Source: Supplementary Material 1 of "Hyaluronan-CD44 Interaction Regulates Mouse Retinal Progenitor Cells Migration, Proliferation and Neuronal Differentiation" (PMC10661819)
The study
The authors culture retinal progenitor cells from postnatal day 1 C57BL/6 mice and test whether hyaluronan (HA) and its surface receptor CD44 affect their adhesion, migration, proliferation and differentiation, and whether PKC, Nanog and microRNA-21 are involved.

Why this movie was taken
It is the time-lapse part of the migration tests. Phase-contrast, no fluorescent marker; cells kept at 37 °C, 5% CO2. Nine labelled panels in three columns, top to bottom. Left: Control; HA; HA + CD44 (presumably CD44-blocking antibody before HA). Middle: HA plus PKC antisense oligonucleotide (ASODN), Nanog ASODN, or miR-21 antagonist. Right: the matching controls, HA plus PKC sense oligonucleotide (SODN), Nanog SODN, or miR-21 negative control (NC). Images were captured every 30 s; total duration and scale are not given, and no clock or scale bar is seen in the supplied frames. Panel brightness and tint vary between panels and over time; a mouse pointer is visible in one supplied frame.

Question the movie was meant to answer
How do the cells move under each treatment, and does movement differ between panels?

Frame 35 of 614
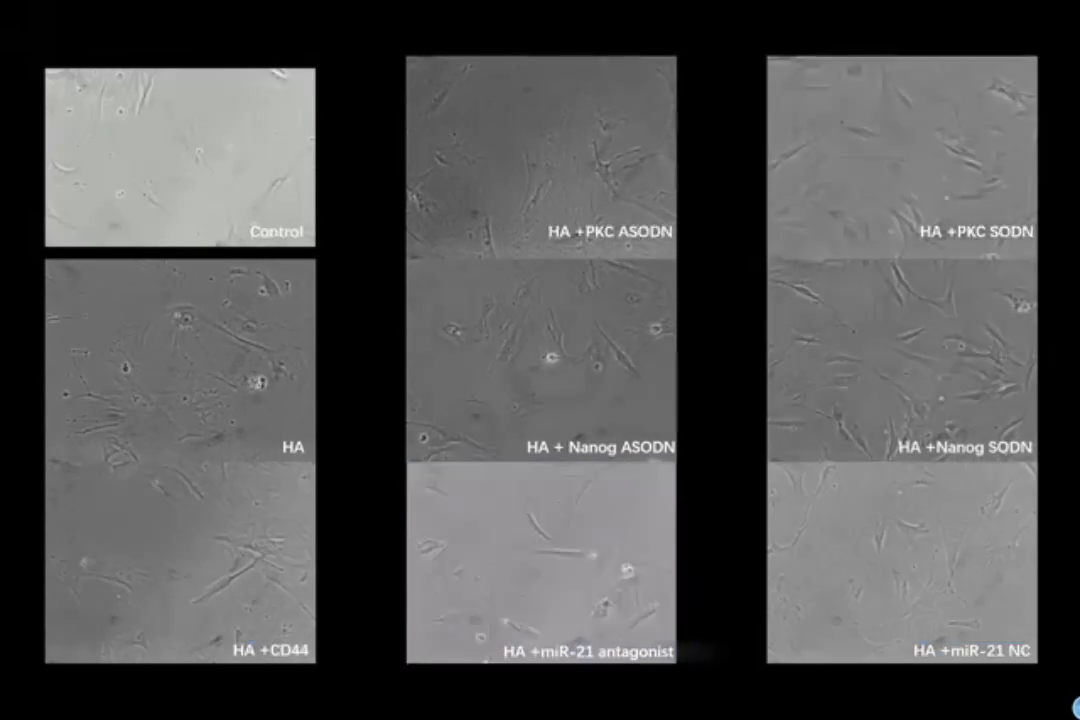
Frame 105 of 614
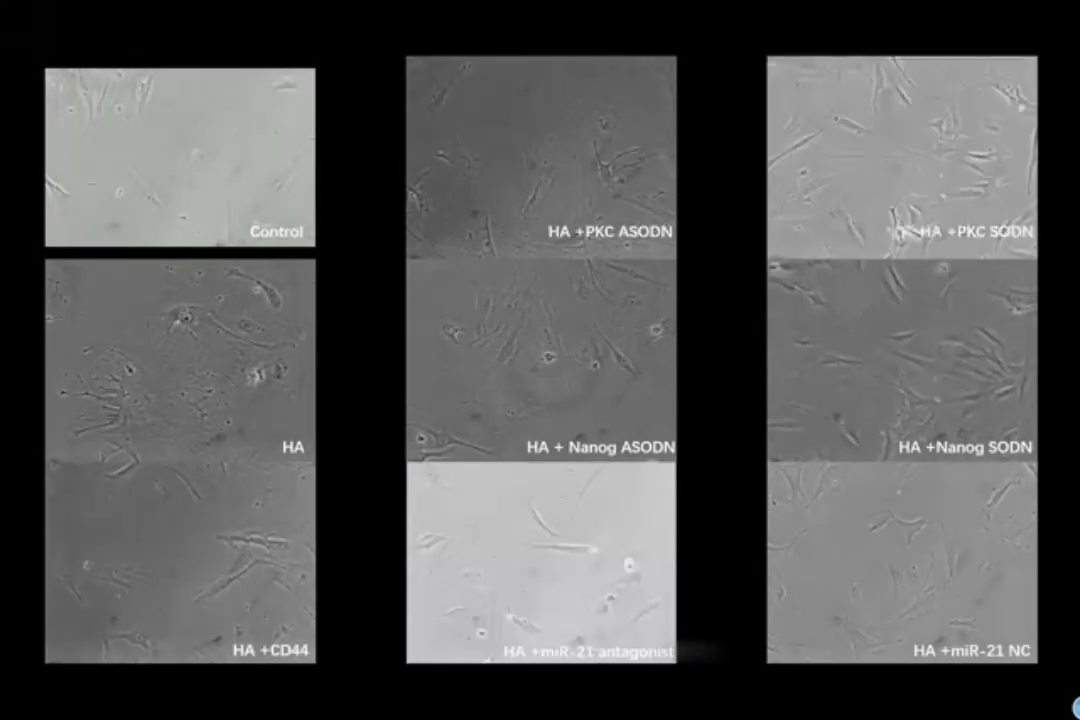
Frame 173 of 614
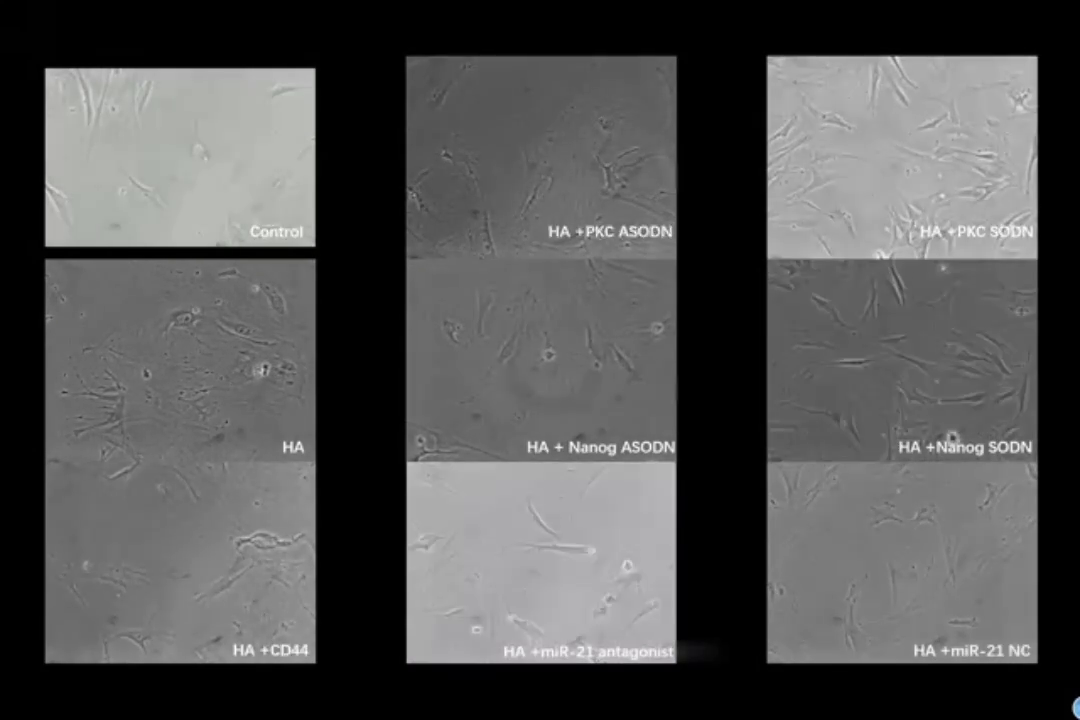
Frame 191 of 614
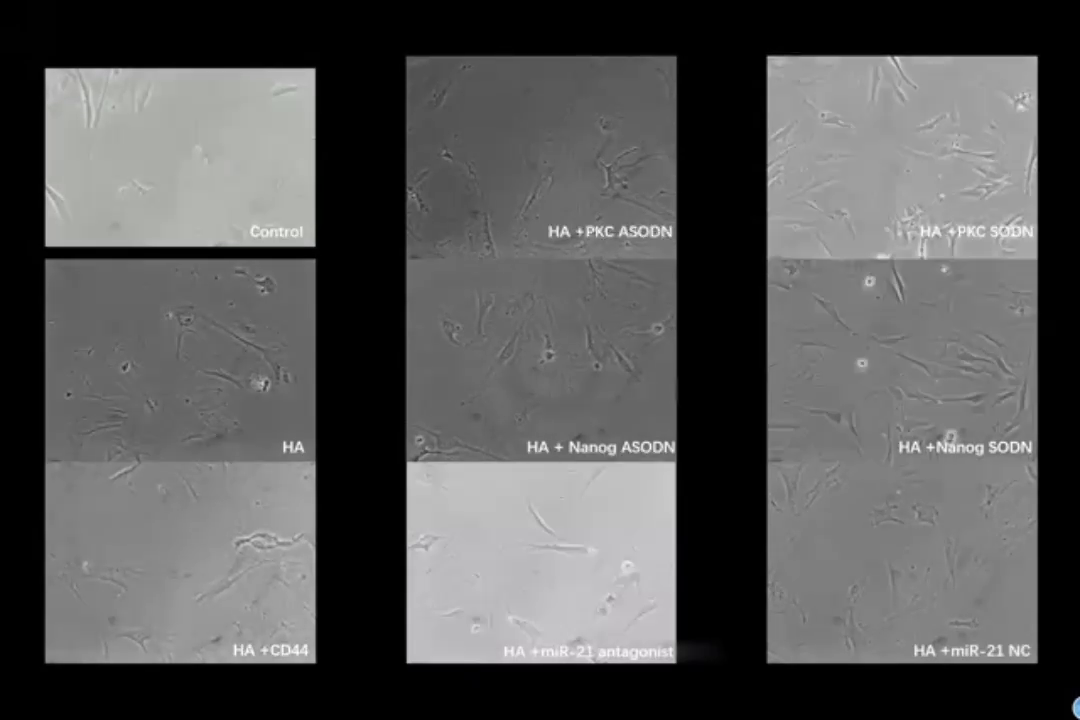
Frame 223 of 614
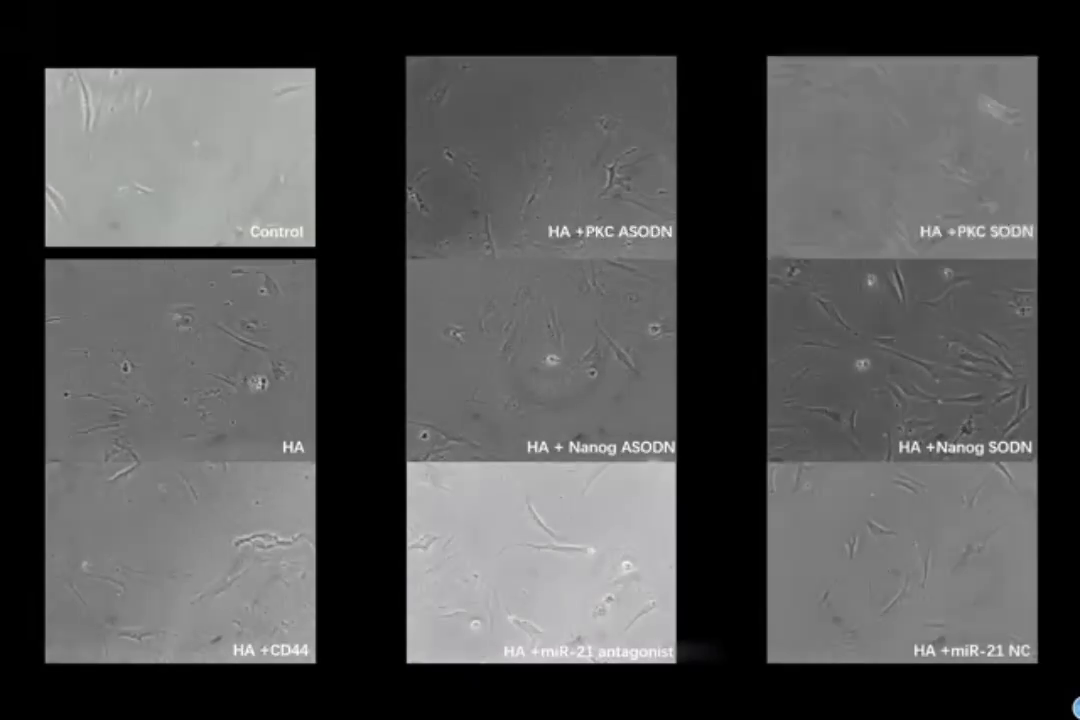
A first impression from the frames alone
A progenitor appears to move its body along a process it laid down earlier. Early in the pass, this cell lies near the upper-left corner and its thin process reaches a point well ahead, close to a small dark speck (frames 35-70). Later, a spindle with its tip near that same point lies well down this line (frames 173-223). The replay shows intermediate positions at frames 385, 403 and 420. By eye the body shifts by more than a tenth of the field width, at least as far as the HA traveller in the notes. In other systems, young neurons fix a leading process first and then pull the nucleus and soma after it. That progenitors do the same here is inference, but it would mean migration is guided by an early, stable process rather than by a broad lamella. Cell identity is uncertain while contrast is poor, about frames 105-140.

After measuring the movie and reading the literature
One moving cell was probably two separating cells
What looked like one retinal progenitor sliding far along a thread it had laid down is a spindle-shaped mass that parts into two bodies, one left behind and one edging only a few percent of the field along the thread, in a single event.

Identity through the merge, and continuity of the thread through a low-contrast stretch, are not settled; no marker exists and a fit made to resolve the merge was inconclusive. All that follows is one event in one panel.

The first reader saw a retinal progenitor in the HA + Nanog SODN panel lay down a fine process and later draw its body along it by more than a tenth of the field. Part of this is there. Early on a thread runs from the upper-left spindle to a dark speck; later a spindle on the same line ends at that speck. The speck moves only about 3 px, so the field did not drift.

The story in between differs. The file replays one sequence every 240 frames, so moments can be averaged over recompressed copies. A kymograph shows two dark lobes that merge and then two bodies that part, from 34 and 50 px to about 26 and 59 px. The early frames chosen by the first reader fall in the merged stretch, and a body remains at the upper left beside the later spindle. Parting starts before contrast is lost, in all three passes.

The lower-right body first goes back from 52 to 47 px and then on to about 60: some 5% of the field from its most overlapped place, 3% net. The larger shift by eye probably compares the merged mass with a spindle whose process had thickened. The thickening is real: contrast rises from 0.25-0.59 to 0.9-1.1 while three other features in the panel stay level or fall. In the clear late interval the body edges about 7 px toward the speck, whose own shift is 2-3 px, while the tip stays.

Best account: two touching cells overlap and separate (55%). Rivals are a second cell arriving from the left while the first moves (18%), walk-past (12%) and splitting of one body (8%). Splitting by ordinary mitosis is unlikely: a neighbour visibly rounds up and this pair does not. Cause and mechanism are untested.

The paper says only that time-lapse agreed with its invasion assay; the migration figure plots no tracks. Process first, soma second is established in neurons, and collision outcomes are well described. What is left is a few pixels of possible process-guided movement in one progenitor. The result is mainly corrective.

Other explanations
1. The spindle is one cell that moves down its process, and the upper-left body is another cell arriving from the left edge (about 18%). For: a line from the left edge appears from frame 241-249 on. Against: the left peak runs smoothly 34 to 28 to 22 px out of the spindle. Even then the shift is about 38 to 60 px, 8% of the field.
2. The cells walk past each other (about 12%). For: unresolved gap. Against: close positions either side.
3. One body splits at phase 90-107, by division or fission (about 8%). Against: two lobes earlier; no bright rounding, whereas the Y-shaped neighbour rounds at 423-431.
4. The first reader's account in full, one cell and over a tenth of the field (about 3%). Against: body left behind, shift 3-8% on any assignment tested except walk-past (34 to 60 px, just under 10%).
5. Compression artefact alone, or something else (about 4%). Against: passes agree, speck still.
Compatible with the main account: recent sister cells (division not seen); part of the early thread by the speck belongs to the Y-shaped cell, whose thread meets it there.

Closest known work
Nearest opened: PMC7490296, review: neurons extend a leading process, then translocate the soma. Same as the first reader's idea; differs in being neurons with measured somal steps. PMC11790904 (passages): process extension triggers somal translocation in olfactory interneurons; same two steps, mechanism tested.
PMC5161303 (opened): colliding cells reverse, stick, walk past or chain; in neural crest 73% reversal, 1.6% walk-past. Closest to what is seen; differs in cell type and confinement.
PMC3871684 (passages): mouse retinal progenitors tracked hourly, centre of mass; same cell type, no such description in the passages read.
PMC4761371 (search listing only): contact inhibition of locomotion.
Left as new: at most a 7-px process-guided shift in one progenitor.

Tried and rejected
Drift: rejected (speck moves about 3 px). Display change as cause of thickening: rejected by three control features. Replay as independent repeat: rejected. Two- versus one-Gaussian fit to settle identity in the merge: inconclusive. Tail lateral offset as identity test: uninformative at low contrast. Automatic speck finding at phases 103-183: fails, values not used. Centroid at phase 223 averaged across the loop splice (55.9 px) went against the trend; single frames 217-223 give 60.3-61.5, so the splice caused it. Speed: not possible without scale or clock.

